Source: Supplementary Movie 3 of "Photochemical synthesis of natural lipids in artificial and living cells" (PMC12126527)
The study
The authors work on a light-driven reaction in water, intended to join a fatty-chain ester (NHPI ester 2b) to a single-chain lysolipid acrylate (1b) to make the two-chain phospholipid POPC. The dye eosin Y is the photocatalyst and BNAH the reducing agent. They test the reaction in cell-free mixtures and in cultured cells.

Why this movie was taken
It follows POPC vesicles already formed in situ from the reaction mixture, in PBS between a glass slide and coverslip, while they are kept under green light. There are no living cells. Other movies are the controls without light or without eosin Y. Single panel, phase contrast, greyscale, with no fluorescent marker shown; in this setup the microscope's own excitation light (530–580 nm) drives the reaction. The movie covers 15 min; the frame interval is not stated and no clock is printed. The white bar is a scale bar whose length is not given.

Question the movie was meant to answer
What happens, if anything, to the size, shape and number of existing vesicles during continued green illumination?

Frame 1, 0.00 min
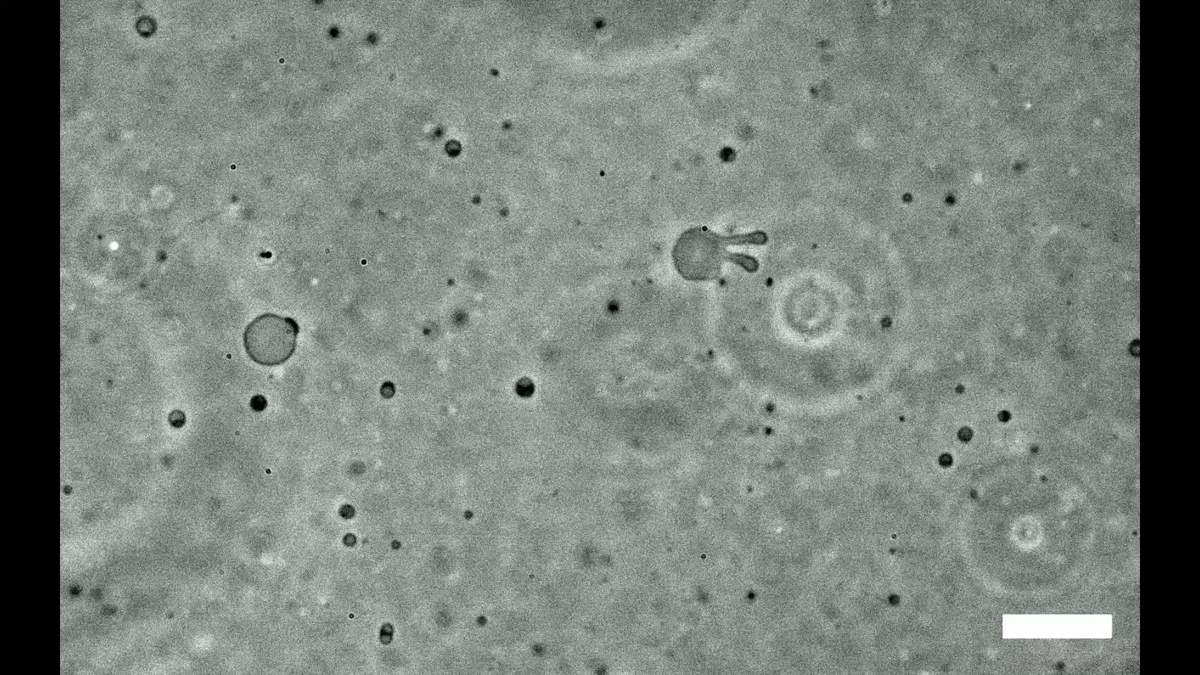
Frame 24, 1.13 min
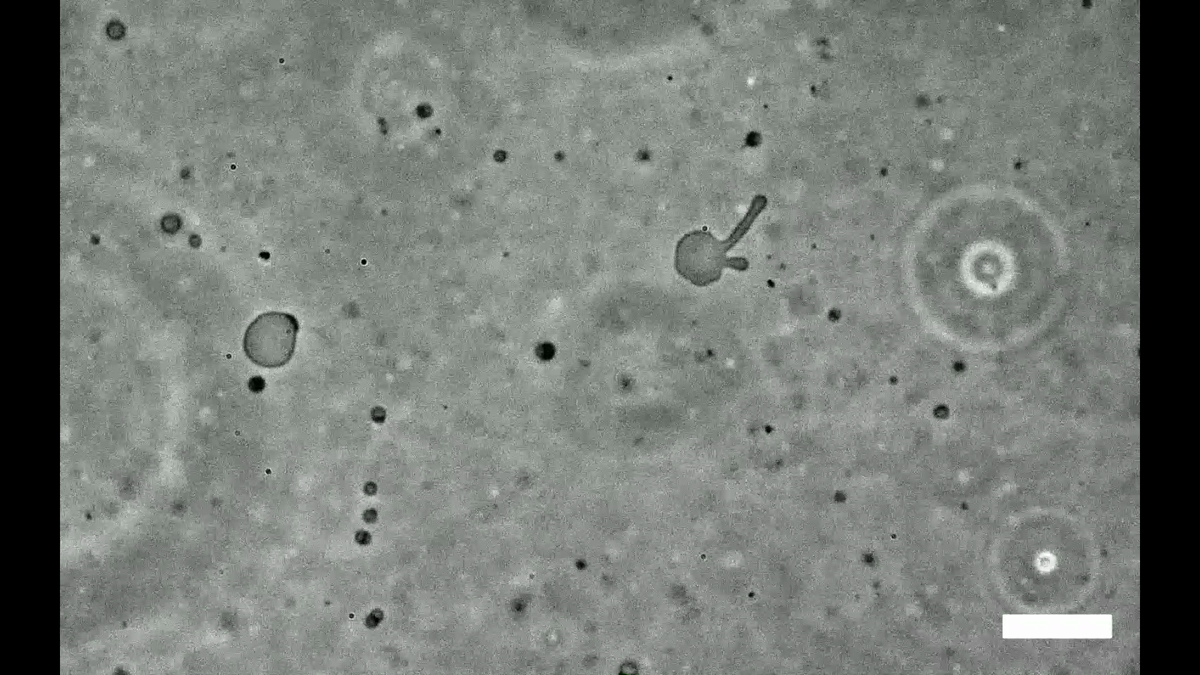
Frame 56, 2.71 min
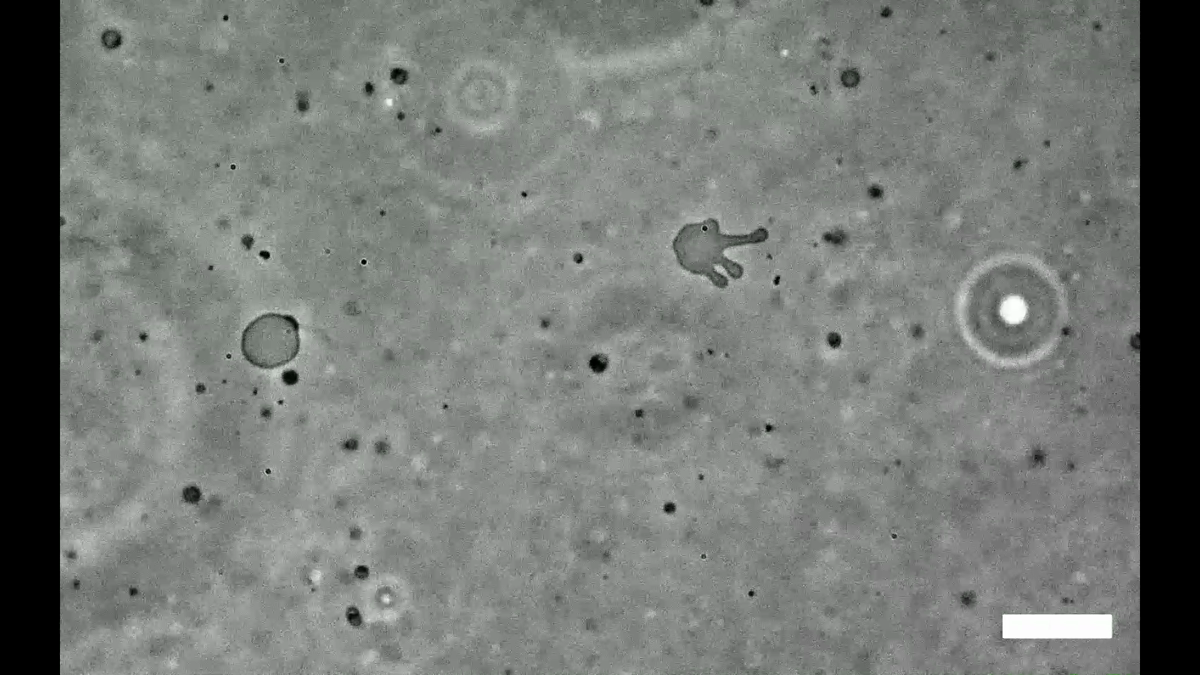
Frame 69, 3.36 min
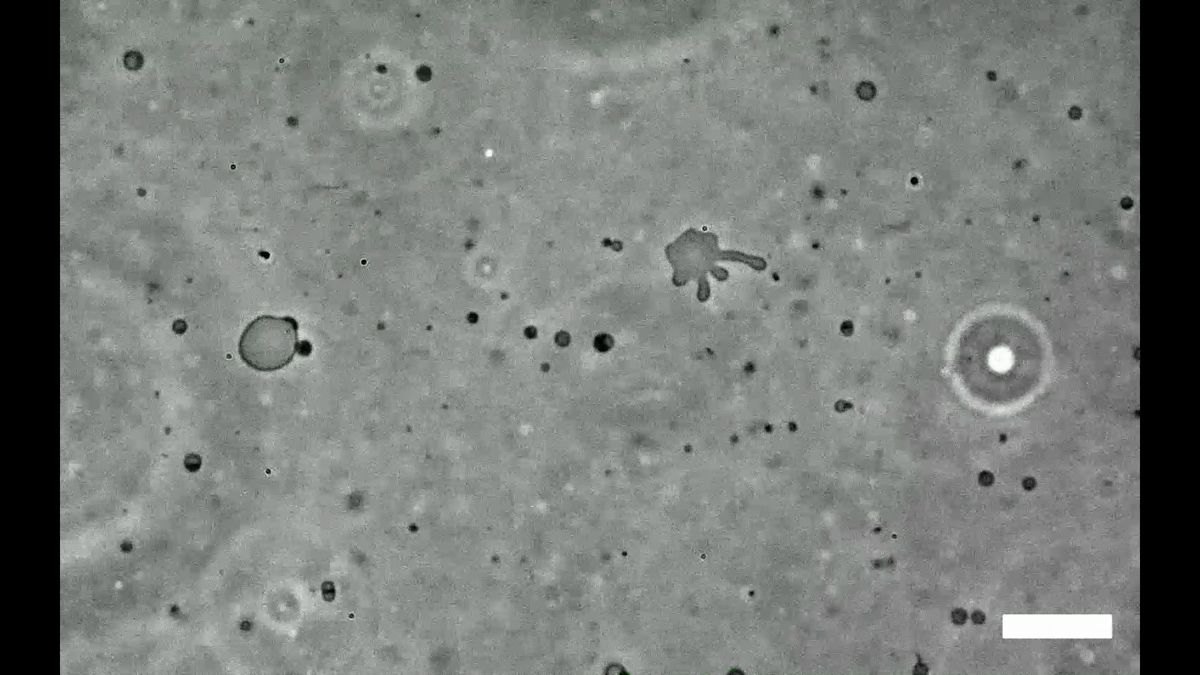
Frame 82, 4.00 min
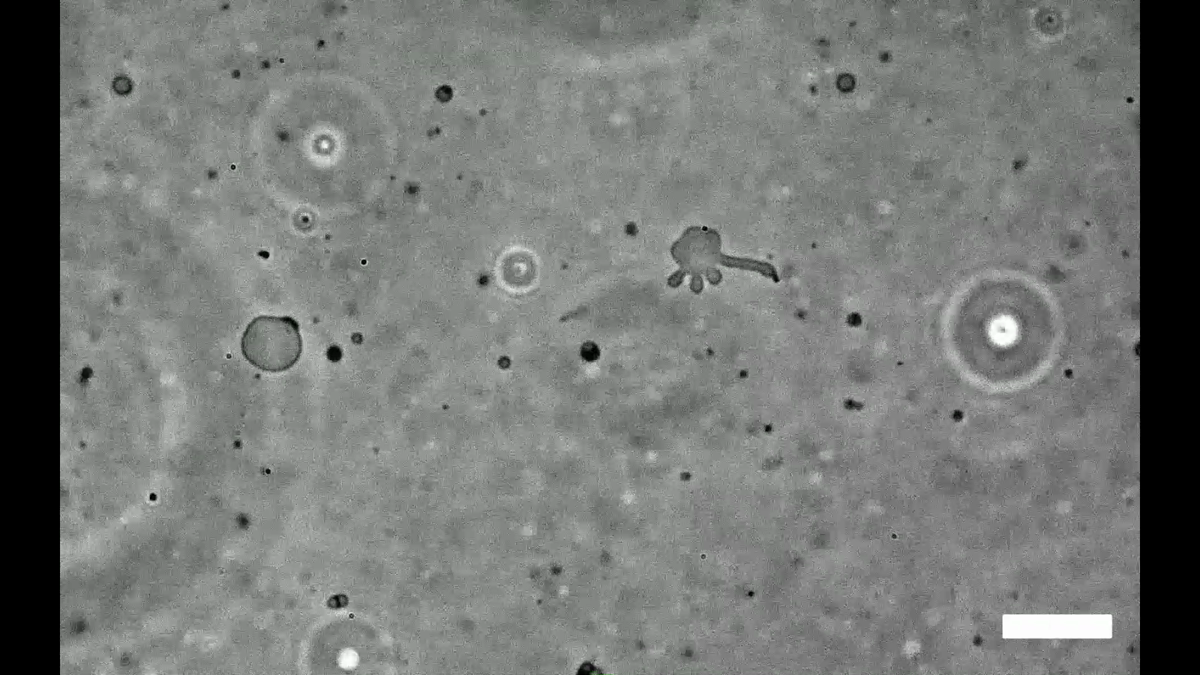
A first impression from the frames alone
The round vesicle gains projected area at a nearly constant rate, without an exponential rise or a clear plateau. Frames: squaring the relative diameters in the notes gives about 1.25 times the starting area at 4.0 min, 1.37 at 6.1, 1.49 at 8.2, 1.59 at 10.1, 1.69 at 11.9 and 1.74 at 13.3 min. That is about 6% of the starting area per minute, slightly faster at the start. Knowledge: uptake proportional to existing membrane would accelerate, whereas spreading on glass should slow and saturate as slack or volume runs out. Inference: a near-constant rate suggests growth set by supply, such as light-limited synthesis of POPC or delivery from the surrounding mixture, and not by the vesicle's own surface. It is one vesicle, and over a 1.7-fold range the curves are hard to tell apart.

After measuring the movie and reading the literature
Lit lipid vesicle grows steadily, slowing only slightly
One round lipid vesicle under green light gains outline area at an almost even, slightly slowing pace for 13 minutes and does not speed up exponentially; a vesicle in a longer movie slows strongly, and neighbours in a third movie grow at unequal rates or not at all, so what sets the pace stays untested.

What would decide the cause could not be tested here: there is no intensity series, no light-off pause and no view of vesicle depth. The curve itself can be measured.

In Movie 3 one vesicle was traced in every frame. Its projected area rises 1.72-fold by 13.3 min at about 107 px2/min, or 5.8% of the starting area per minute. The first reader's figures agree within about 2%. Ring width is steady until about 13 min, no frames repeat and the outline stays nearly circular, so focus, splicing and in-plane rounding do not explain the trend. The last usable frame is 282, not 295.

The curve is not exponential, and this holds in 2 of 2 vesicles fitted (Movie 3; Movie 1 after 9 min). A straight line is good but not best. The slope declines from about 116 to 96 px2/min, and the bootstrap interval for curvature excludes zero. A slowly saturating curve, or a straight line in volume, fits slightly better. 'Nearly constant' is a fair description; the growth law is open.

Light matters, on thin evidence: the single usable unlit vesicle gains about 6% in 20 min, against 72% in 13 min here. A second unlit vesicle was mis-tracked and is not counted.

Other lit movies limit the reading. In Movie 1 one vesicle gains roughly 400 px2 per minute from 5 to 10 min without accelerating, then slows strongly; after 9 min a saturating fit beats a line by 125 AIC units. The missing plateau in Movie 3 may therefore be a short window. In Movie 2, four neighbours in one field behave differently: about 76, 44, 18 and 1 px2/min, the fastest curving slightly upward. Focus drift makes these rates rough, but a shared supply did not produce a shared rate.

The mechanism is inferred. Bulk synthesis finishes in about one minute, so delivery from the unlit surround, which the authors propose, is the simplest account. Surface-proportional uptake with falling supply, water entry, transfer from attached membrane, or flattening could give similar single curves. Buds on the Movie 1 vesicle flatten as it grows, so a membrane reservoir is plausible there.

In the parts read, the source shows growth only as pictures. Area curves exist for in situ phospholipid synthesis (PMC6336860), and light-driven polymer vesicles slow on local depletion (PMC5270245). What is left as new is one vesicle's rate curve in this system: a sound but modest measurement that needs many vesicles at several light intensities.

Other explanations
(1) Water or solute entry sets the pace (volume-linear): AIC 1205 vs 1213 for area-linear to 13 min, 1177 vs 1198 to 13.6 min; a sphere would have gained about 2.2-fold in volume. Depth unmeasured. 15%. (2) Existing membrane drawn from the cap or buds: surface buds on the Movie 1 vesicle flatten as it grows; the Movie 3 cap stays visible and was not quantified. 15%. (3) Uptake proportional to own surface: at constant supply it predicts exponential growth, rejected in 2 of 2 vesicles fitted (AIC 1345 vs 1213; after 9 min in Movie 1, 1285 vs 1253 linear and 1128 saturating). Not excluded if supply falls, and Movie 2 vesicle c curves upward. 12%. (4) Flattening or spreading on glass: a saturating curve does fit slightly better than a line, and interior contrast weakens from -8 to between -3 and -5 grey levels, not monotonically. The first reader's refutation condition (saturating fit clearly better) is met only weakly in Movie 3, strongly in Movie 1. The one large unlit vesicle barely changes, which speaks against spontaneous spreading. 10%. (5) Focus or segmentation artefact: not the main trend in Movie 3, but it spoils the last 1.5 min and makes Movie 2 rates rough. 3%.

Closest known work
PMC12126527 (source, opened): same vesicles and same supply-by-diffusion idea; no growth curve found. PMC6336860 (opened in passages) is nearest for the measurement: giant vesicles making phospholipid in situ, relative area 1 to about 1.2 in 600 s without significant volume change; different chemistry, budding. PMC5270245 (opened in passages) is nearest for kinetics: light-driven giant polymer vesicles with sigmoid growth that slows on local monomer depletion and is slower at lower light. PMC12113545 (opened in passages): model with exponential area growth at fixed external lipid. Left as new: only the numerical area curve of one POPC vesicle in this photochemical system, and its departure from exponential. PMC9515091, PMC6336818 and PMC11638963 were seen as search results only.

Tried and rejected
First segmentation drifted onto an optics speck and was discarded; the second clipped the ring and followed its inner edge, and was replaced (a check gave no output). Movie 2 whole-movie traces show false jumps at the refocus at frames 61-62, so only frames from 62 on were used. M2b, M2f and M6c were lost by the tracker. M6b is not used because its contour straddled the edge; its trace rose from 768 to 908 and then fell to 691 px2 in the dark, so the unlit control rests on one vesicle. Threshold segmentation of the branching neighbour failed, so there is no membrane budget. Scale bars differ in pixel length between movies and have no stated length, so px2/min rates cannot be compared across movies. Fixed dots recur at the same pixels in other movies: optics dust, not landmarks for drift.

